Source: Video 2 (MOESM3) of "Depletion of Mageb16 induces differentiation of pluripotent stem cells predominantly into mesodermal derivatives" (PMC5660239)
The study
The authors stably knock down (KD) Mageb16 by shRNA in murine CGR8 embryonic stem cells, let the cells differentiate randomly as embryoid bodies (EBs) made by the hanging drop method, and compare them with scrambled-shRNA controls (SCR) up to day 22, mainly by microarray.

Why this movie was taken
To monitor contractile foci in EBs. The caption reads 13 days SCR EBs, the control. Both movies carry this same caption although the text refers to videos of SCR and KD EBs, so this file could be the KD one; the genotype is unsure. Single panel, greyscale transmitted light; no marker or colour is described. The large rounded bodies are EBs. The frame interval, playback speed and scale are not given. A short black line in the first frame is unlabelled. Black side bars are only padding.

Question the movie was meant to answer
Do the EBs show spontaneous contraction at day 13, and if so, in which EBs, where and how often?

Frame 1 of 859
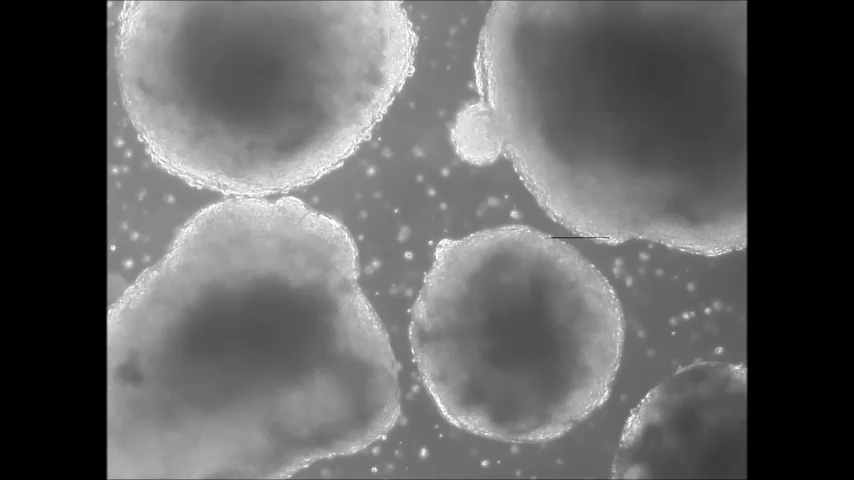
These embryoid bodies (EBs) are free-floating balls of mouse stem cells 13 days into differentiation. In EBs generally, an endoderm-like epithelium forms on the outside while cells inside become ectoderm and mesoderm. Some mesoderm turns into cardiomyocytes, usually from about the second week; in hanging-drop mouse EBs beating is already counted at days 8 to 10 (PMC4399227). Their pacemaker-like cells fire spontaneously, calcium enters and is released from internal stores, sarcomeres shorten, and gap junctions spread the excitation, so a patch of muscle can tug a whole EB rhythmically. The movie asks which EBs have such a working focus, where and how often it beats; whether these are control or Mageb16-knockdown EBs is uncertain.

Five large EBs are in view, all compact and sharply bounded, with a rind of cells that is probably the outer epithelium. Their centres transmit little light, as expected of thick tissue, though dead cells in a poorly oxygenated core could add to this. Growth has been uneven: one EB is broadly lobed, perhaps by fusion, and touches a rounder neighbour, while another carries a small spherical bud. Scattered rounded particles between them are probably shed cells or debris. Cardiomyocytes cannot be recognised without a marker, and a single frame cannot reveal beating, so contractile state is still open.

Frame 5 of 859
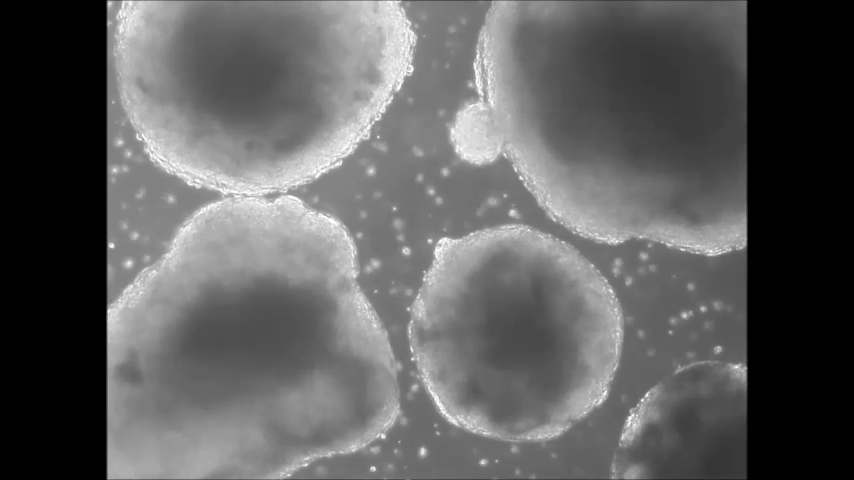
The EBs are all pushed the same way and then begin to spring back, and none of them visibly contracts. By frame 3 the round EB that touches the lobed one has jumped, away from the smaller round EB, by about 1.5% of the smaller EB's diameter, and by frame 5 nearly half of that jump has reversed. The lobed and smaller EBs follow, and the bud and its large parent move roughly half as far, all keeping their outlines. Sharply focused particles between the EBs swing with them, some farther, while most blurred ones hardly move and have probably settled on the dish, which argues against a camera shift.

A pulse of medium carrying loosely held tissue is the likeliest cause. A beating focus out of view could also stir the fluid, and the recoil does not separate the two, since a jolted dish would slosh back just as relaxing muscle would release the tissue. A local dent in one rind, or one EB moving on its own, would favour muscle shortening; I see neither, so contractile state remains open.

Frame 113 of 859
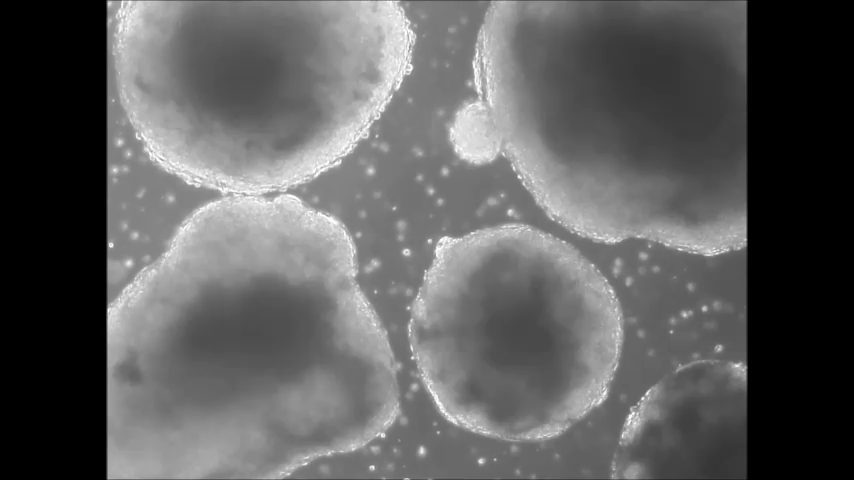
The EBs drift slowly as whole bodies, and none shows a contraction I can identify. After completing the recoil from the first push they give a few weak, shared jerks (up to about frame 47) and then creep in the direction of that push. Over the interval most move by roughly 0.3 to 0.7% of the smaller round EB's diameter, while settled blurred particles stay where they were. The smaller round EB also begins to turn clockwise, by about 0.3 degrees.

Outer cell layers keep their curvature, the touching pair keeps its narrow contact and the bud stays seated, so the tissue is being carried, not reshaped. A slow current in the medium or gradual settling of loose tissue would do this; cardiomyocytes would instead shorten one region and let it relax.

This does not show that the EBs lack cardiomyocytes. Muscle could be quiescent, too deep or too weakly coupled to move the surface. Beating remains undemonstrated here, and no rate can be estimated.

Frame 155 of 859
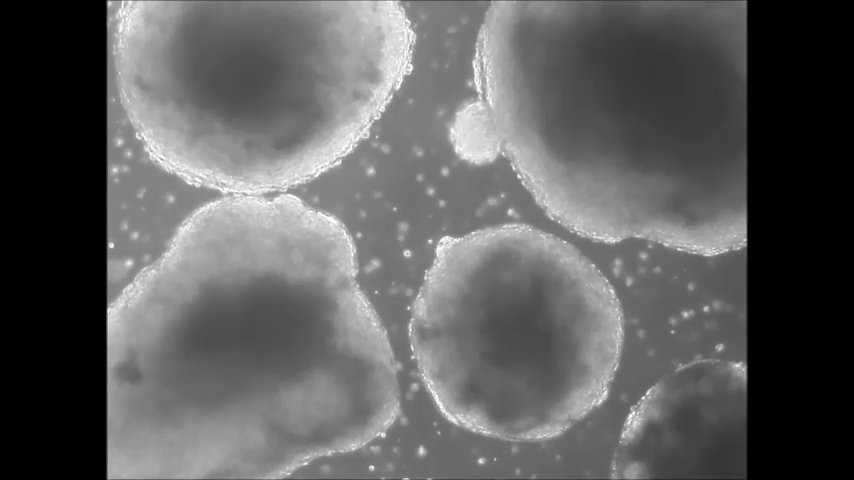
The EBs are still at first, then become restless together, with no local shortening. A faint shared jerk passes around frames 121 to 125, others follow from about frame 137, and at the end all the EBs are pushed a little and then swing back toward the smaller round EB's side, the round EB touching the lobed one moving farthest. Particles in focus swing with them, and those stuck to the dish do not.

Every EB moves at the same moment and along the same line, while outer cell layers keep their curvature and the contact of the touching pair neither opens nor tightens. Separate EBs are not joined by gap junctions, so cardiomyocytes in different EBs would not be expected to fire in step; one shared push through the medium explains this better. The smaller round EB meanwhile goes on turning very slowly clockwise.

Quiescent or weak muscle would not be visible against this shared motion, so contractile state is unresolved.

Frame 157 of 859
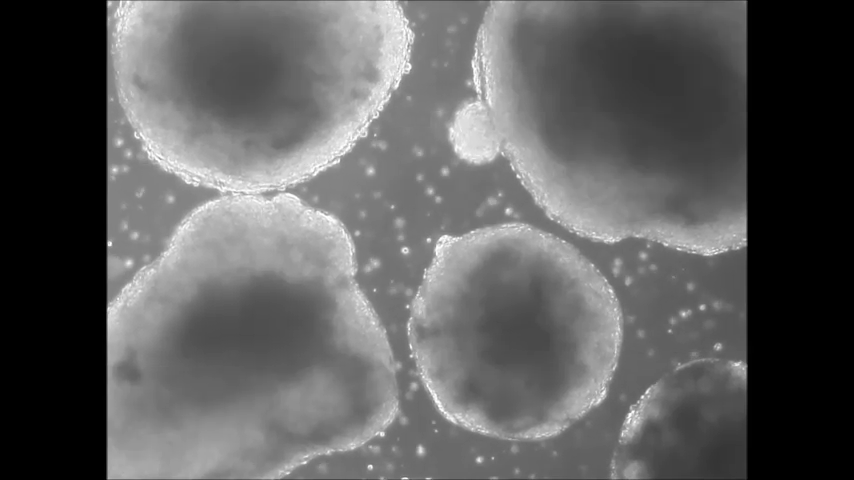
The EBs are pushed together again within two frames, and I can see no local squeeze. They had just swung the other way, and now reverse: the round EB touching the lobed one moves almost rigidly by about 0.9% of the smaller round EB's diameter. The lobed EB, the smaller round EB and the partly visible corner EB move by more than half as much, and the bud and its parent by about a third. The smaller round EB also turns clockwise by about 0.2 degrees in the same jerk. Particles in focus move with the tissue, some farther, while many blurred ones stay still and are probably stuck to the dish.

That split argues that the medium moved and carried the loosely resting EBs with it, as in the first push; differences in how firmly each EB rests on the dish would grade the response. Vibration sloshing the medium is the simplest driver. An EB beating out of view could also stir the fluid, but cardiomyocytes within one of these EBs should move that EB separately from its neighbours, and none does. No contractile focus can be assigned.

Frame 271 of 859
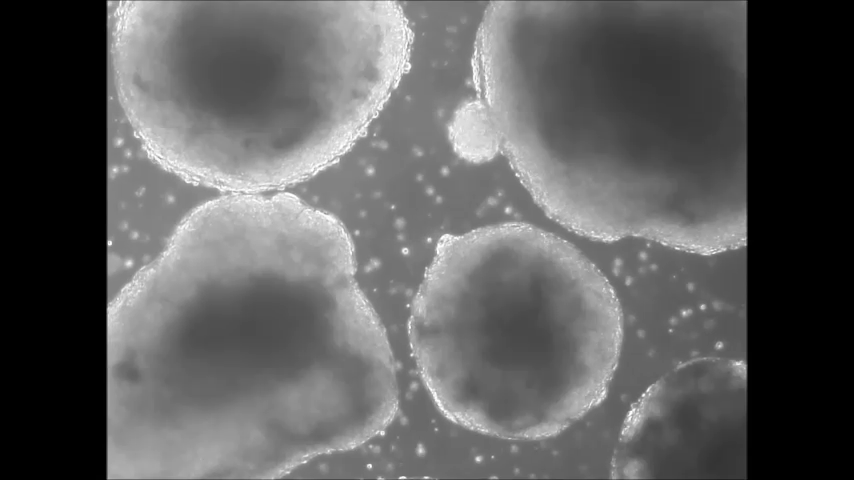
The EBs go on being shaken together for a while and then settle, still without any cycle of local shortening and relaxation. Part of the last push reverses within two frames, and weaker shared jerks follow until about frame 190; by the end of the interval the tissue is almost motionless apart from a slow creep.

The EBs do not go back to where they were. All have been carried a little farther in the direction of the pushes, most clearly the corner EB, the bud and the bud's large parent (by about 0.5 to 0.8% of the smaller round EB's diameter), and the smaller round EB has turned clockwise by a further 0.4 degrees. Particles stuck to the dish stay put, so the tissue and medium moved over them.

Reversible jerks on top of a one-way drift fit loosely resting tissue in moving medium. Cardiomyocytes would let the tissue return to its starting shape and place after each beat. Quiescent muscle cannot be excluded, and no focus or rate can be assigned.

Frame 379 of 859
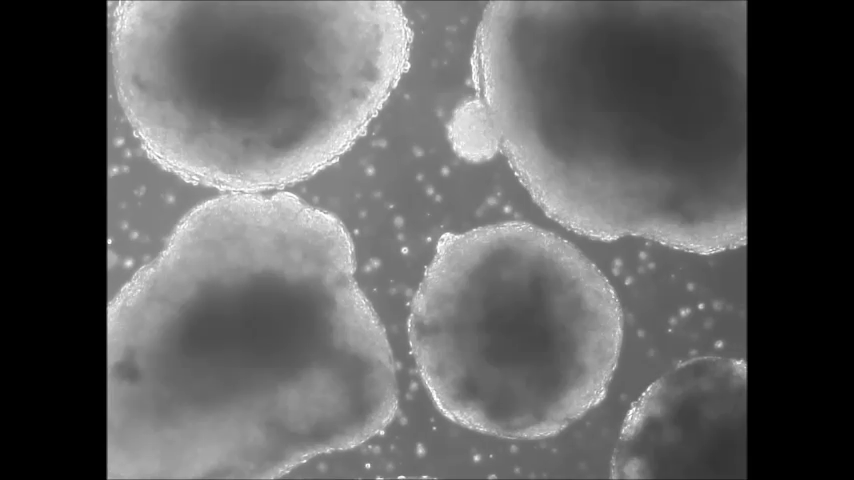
The EBs drift slowly together, with no cycle of shortening and relaxation that I can identify. The round EB touching the lobed one, the lobed EB, the bud, its large parent and the corner EB all creep by roughly 0.3 to 0.6% of the smaller round EB's diameter. A few weak jerks shared by all the EBs, around frames 293 to 321, are superimposed on this creep.

The bud travels as far as its parent, so it is carried with it as one piece and does not sway on a flexible stalk. The smaller round EB turns clockwise by about 0.6 degrees while keeping its size and outline, which suggests it is being rolled by the medium, since muscle shortening would deform it.

No muscle patch dents or shortens any tissue surface, so this stretch gives no support for strong contraction in these EBs. Quiescent or very weak cardiomyocytes would look the same.

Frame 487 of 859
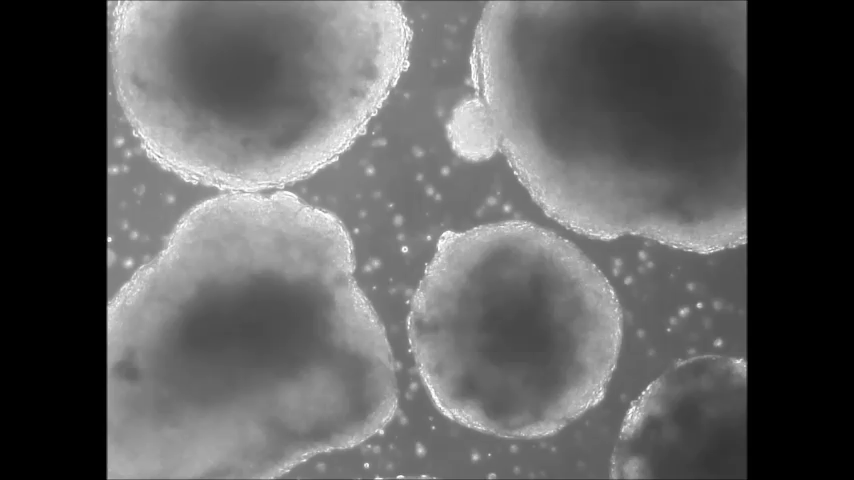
The EBs become restless again, jerking together without any local shortening. From about frame 413 to 480 a run of small shared jerks, each partly recovering, moves all the EBs along the same line as the earlier pushes. The round EB touching the lobed one moves most, the bud and its parent least. Outer cell layers keep their curvature and the bud stays seated.

The jerks come at irregular spacing and reach every EB at once, which pacemaker-driven cardiomyocytes in separate, unconnected EBs would not be expected to produce. Vibration passed through the medium is more likely, though a distant beating EB could also stir it.

The slow drift also continues, by about 0.5% of the smaller round EB's diameter, and carries sharply focused particles along while settled ones stay. The smaller round EB turns clockwise by another 0.8 degrees. No muscle patch can be assigned, and weak or silent muscle remains possible.

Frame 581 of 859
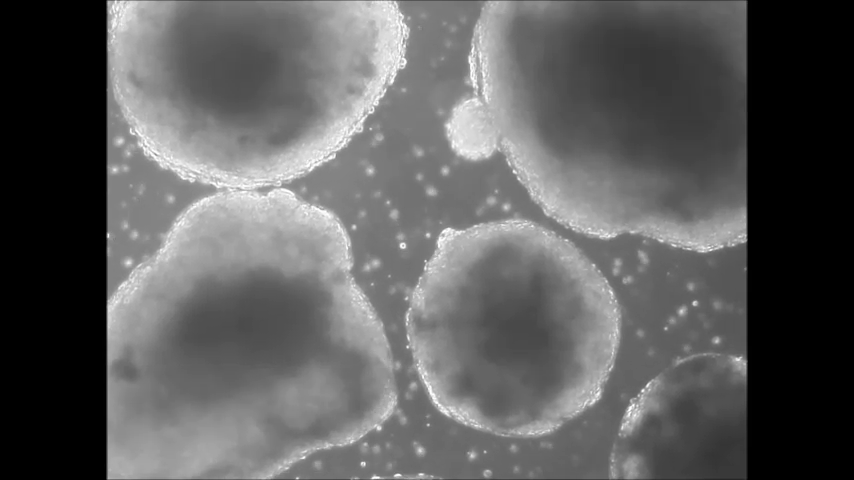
The EBs drift quietly until about frame 533 and are then shaken hard and repeatedly, still as whole bodies. The round EB touching the lobed one reverses direction many times in the last fifty frames, with single jerks of up to about 0.8% of the smaller round EB's diameter. The lobed and smaller EBs follow in step with smaller strokes, and the bud-bearing EB moves least. Suspended particles in focus travel with them, and those stuck to the dish do not.

The strokes are irregular in size and spacing and reach every EB together, while no rind dents and no contact opens. Cardiomyocytes driving one EB would move that EB out of step with its unconnected neighbours, so recoil here is better read as sloshing than as relaxing muscle.

The shaking also carries the tissue forward: the touching pair ends displaced by about 1.5 to 1.8% of the smaller EB's diameter, the fastest drift so far, and the lobed EB turns slightly anticlockwise while the smaller round EB turns about 1 degree clockwise. No focus or rate can be assigned.

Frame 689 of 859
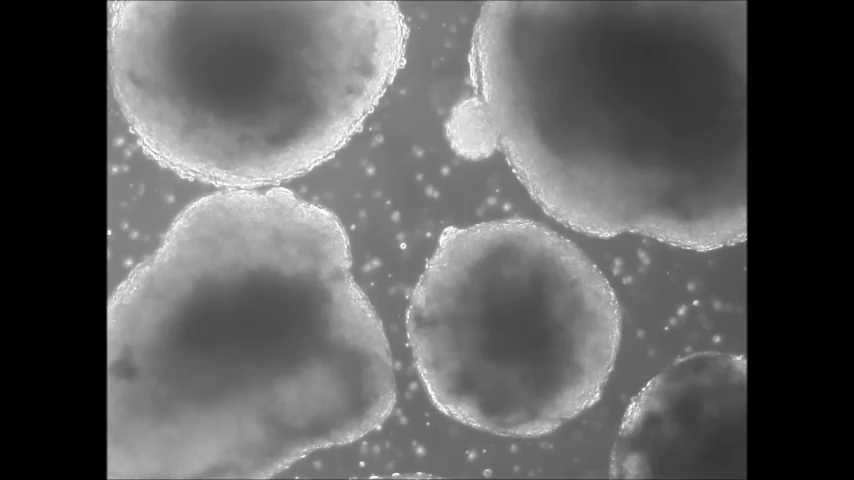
The EBs undergo the strongest swings yet and then calm down. Around frames 585 to 593 the round EB touching the lobed one is thrown back and forth twice, with strokes of up to about 1.3% of the smaller round EB's diameter, and the lobed, smaller, bud-bearing and corner EBs all reverse at the same moments. Weaker shared jerks fade out by about frame 660.

This could look like beating, but each EB moves as a nearly rigid body, the strokes are uneven, and free particles swing too while those on the dish stay still. Cardiomyocytes would shorten one patch of tissue and leave unconnected EBs out of step. A disturbance passing through the medium therefore fits best, with an unseen beating EB a weaker possibility.

The tissue does not settle back to its earlier place. The lobed EB's flank has moved by nearly 1% of the smaller EB's diameter and the EB keeps turning anticlockwise, while the smaller round EB turns clockwise by another degree. Medium running between them and dragging both facing flanks the same way would produce this opposite rotation. Focus and rate stay unassigned.

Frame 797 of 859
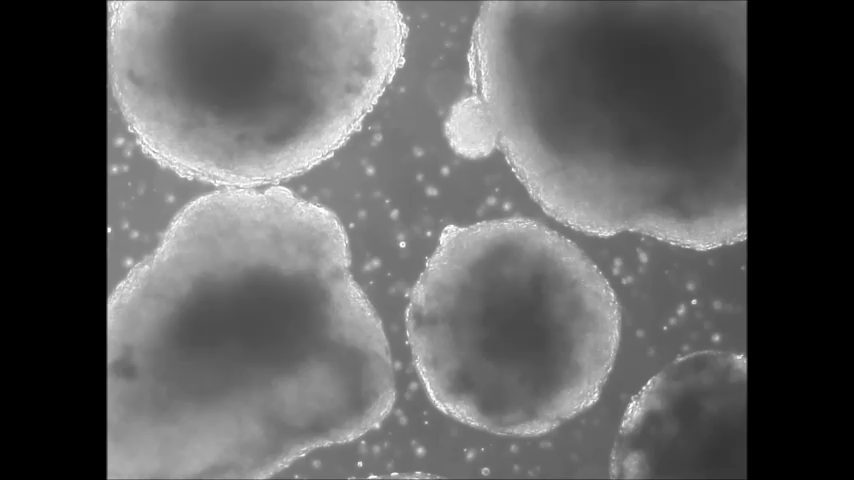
The EBs are carried slowly onward, with only weak shared jerks and no local shortening I can identify. The round EB touching the lobed one, the lobed EB, the bud and its parent and the corner EB all drift steadily in the same direction as before, by about 0.4 to 0.7% of the smaller round EB's diameter, together with sharply focused particles. Many blurred particles have not moved. Because the displacement builds up through the interval, it is a continuing creep and not one push at the end.

Small jerks around frames 717 to 731, 745 to 753 and 767 to 783 reach all the EBs together and mostly recover at once, so they are probably faint versions of the earlier shaking.

The smaller round EB turns clockwise by about 0.8 degrees and the lobed EB slightly the other way, both keeping size and outline. Drag from moving medium explains translation, rotation and preserved shape together; a cardiomyocyte focus would explain none of them well. Silent or weak muscle is still possible.

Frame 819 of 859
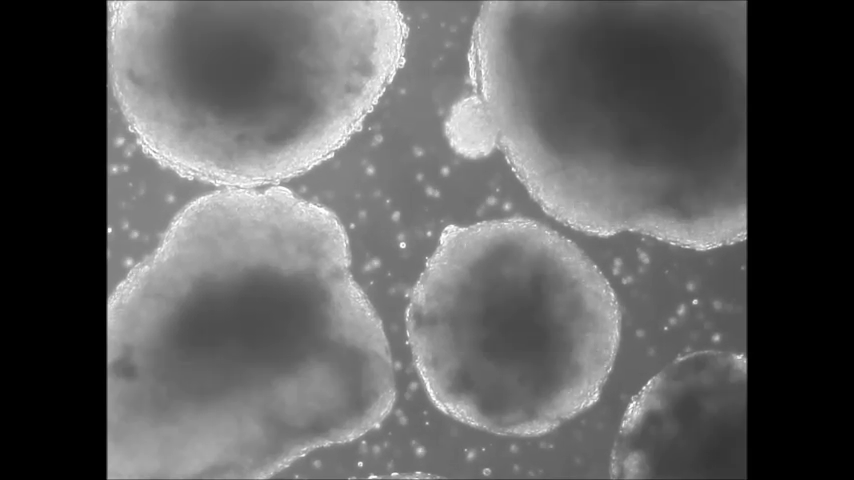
The EBs are nearly still, apart from one weak jerk, and I can see no shortening of any tissue. Around frames 809 to 813 all of them are nudged in the usual direction and spring back, and the round EB touching the lobed one ends very slightly back toward the smaller round EB, along with the sharply focused particles. Settled particles do not move. The contact between the touching pair holds, the bud does not sway on its parent, and the outer cell layers keep their curvature.

This small return does not undo the accumulated drift. It probably reflects medium and loosely resting tissue easing back after a disturbance.

Cardiomyocytes resting between beats would also leave the tissue still, so calm alone does not exclude muscle. But the one jerk caught here again reached separate EBs and free particles together, which favours a push through the medium, and no focus or rate can be assigned.

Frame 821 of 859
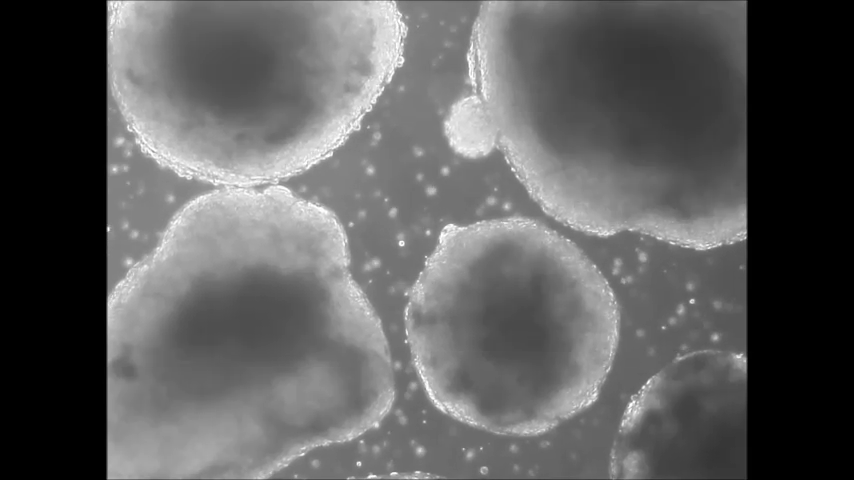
The EBs are pushed again, abruptly: within two frames the tissue is displaced in the same direction as in the earlier pulses. The round EB touching the lobed one moves most, by about 0.7% of the smaller round EB's diameter, and keeps its curvature. The lobed EB moves about as far, the smaller round EB somewhat less, and the corner EB, the bud and its large parent by a third to a half as much. Free particles move too, even those far from the touching pair, while many blurred ones stay put, so medium and loosely resting tissue are moving over a fixed layer, not the camera.

Cardiomyocytes firing together through gap junctions could start a movement this suddenly, but they would move their own EB first and most, denting or shortening part of it. Here separate EBs with no tissue connection start together and stay rigid, and the smaller round EB turns by about 0.2 degrees in the same stroke. A jolt passing through the medium explains this better than beating. The pulses are unevenly spaced, so no focus or rate can be assigned.

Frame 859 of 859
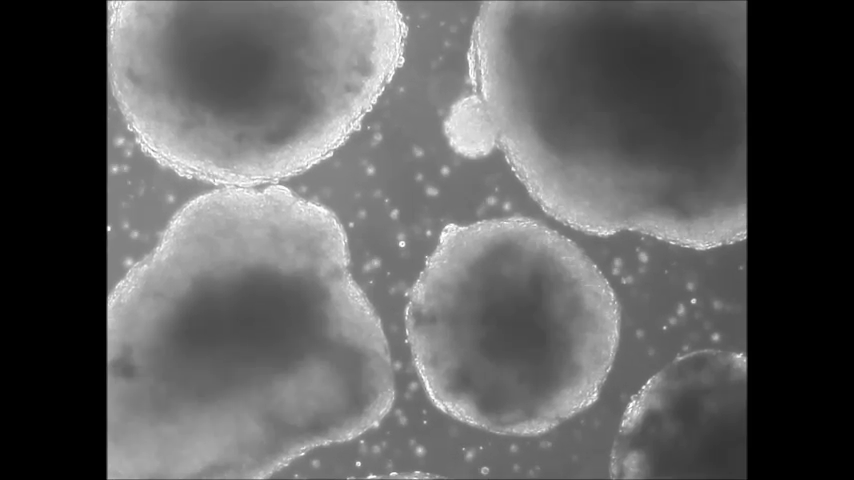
The EBs spring partly back from the last push and are then shaken a few more times until the movie ends. By frame 827 the round EB touching the lobed one has regained a little over half of the displacement, but further shared jerks follow, and at the last frame it lies close to where the push had put it. The lobed and smaller EBs end slightly beyond that. So the recoil was real but brief, and the tissue is not back at rest. Contact of the touching pair, seat of the bud and curvature of the outer layers are all preserved.

Shortening as calcium rises and relaxing as it is cleared could also give a fast push and return, but all the EBs and the free particles keep time with each other, at uneven intervals. Loosely resting tissue rocked by moving medium remains the better reading.

Over the whole movie no EB shortens locally or moves on its own, so no contractile focus or rate can be assigned. Weak or silent cardiomyocytes are not excluded, and the genotype cannot be told from these movements.

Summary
Embryoid bodies (EBs) are balls of differentiating stem cells. In EBs generally, some mesoderm becomes cardiomyocytes, whose spontaneous calcium-driven firing spreads through gap junctions and can tug the tissue rhythmically. Here, at day 13, five compact EBs with a cell-rich rind are in view, and the edge of what is probably a sixth enters by frame 379.

Two kinds of movement run through the movie. First, all the EBs and the free particles are jerked to and fro together, along one line, in irregular bursts: at the start, around frames 121–190, 413–480, 533–660 (strongest near 585–593) and 809–859, with weaker jerks and near-still stretches between. The EBs keep time almost perfectly (correlations of about 0.9 or more between them) but differ about threefold in stroke, the round EB touching the lobed one moving most and the bud and its parent least.

Second, the tissue drifts one way throughout, in the direction from the smaller round EB toward the touching pair's round member. The EBs end displaced by about 4 to 6% of the smaller EB's diameter, while particles stuck to the dish do not move. The EBs stay nearly rigid, with size changes of at most about 0.3%.

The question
No convincing spontaneous contraction is seen in any EB in view. No rind dents, no EB moves out of step with its neighbours, and the jerks have no steady interval, so no contractile focus or rate can be given. Separate EBs share no gap junctions, so their simultaneous motion, shared by free particles, points to the medium as carrier, probably set moving by vibration or handling. An EB beating out of view is a weaker possibility.

The companion movie with the same caption shows what beating looks like here: neighbouring EBs give sharp pulses that spring back, each on its own schedule, one roughly every 25–35 frames and another about every 40–85 frames. Pulses of that kind, about as large as many of the jerks here, are absent from this file. A local tug smaller than about 0.5% of an EB's diameter, or silent muscle, could still be hidden.

The two movies therefore differ in contractile behaviour, but which is control and which is knockdown remains unsure. Mageb16 depletion has been reported to bias cells toward mesoderm (PMC13077175), which does not by itself predict more or less beating. One field of each cannot support a genotype conclusion.

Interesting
1. The smaller round EB turns clockwise by nearly 6 degrees, and its surface knob turns with the interior, so the body rotates and the knob is not migrating. The lobed EB turns about 1.6 degrees the other way, so their facing flanks travel in the same direction. Medium streaming through the gap and dragging both sides would do this, and rolling on the dish could contribute. Confidence is high in the rotation, moderate in the cause. Added tracer beads, or the same EBs held in gel, would test it.

2. The round EB and the top of its lobed neighbour travel together, with only a slight slip as the lobed EB turns. Weak adhesion, perhaps early fusion, could couple them, but shared flow could also do so. I have low confidence in adhesion. Gentle separation, E-cadherin staining and calcium imaging across the contact would show whether they are mechanically or electrically joined.

3. The bud travels nearly as far as its parent and never sways separately, so it is firmly attached. It could be a small fused EB, an outgrowth or a fluid-filled cyst; I cannot tell which. Earlier time-lapse and sections stained for endoderm and mesoderm markers would distinguish these.

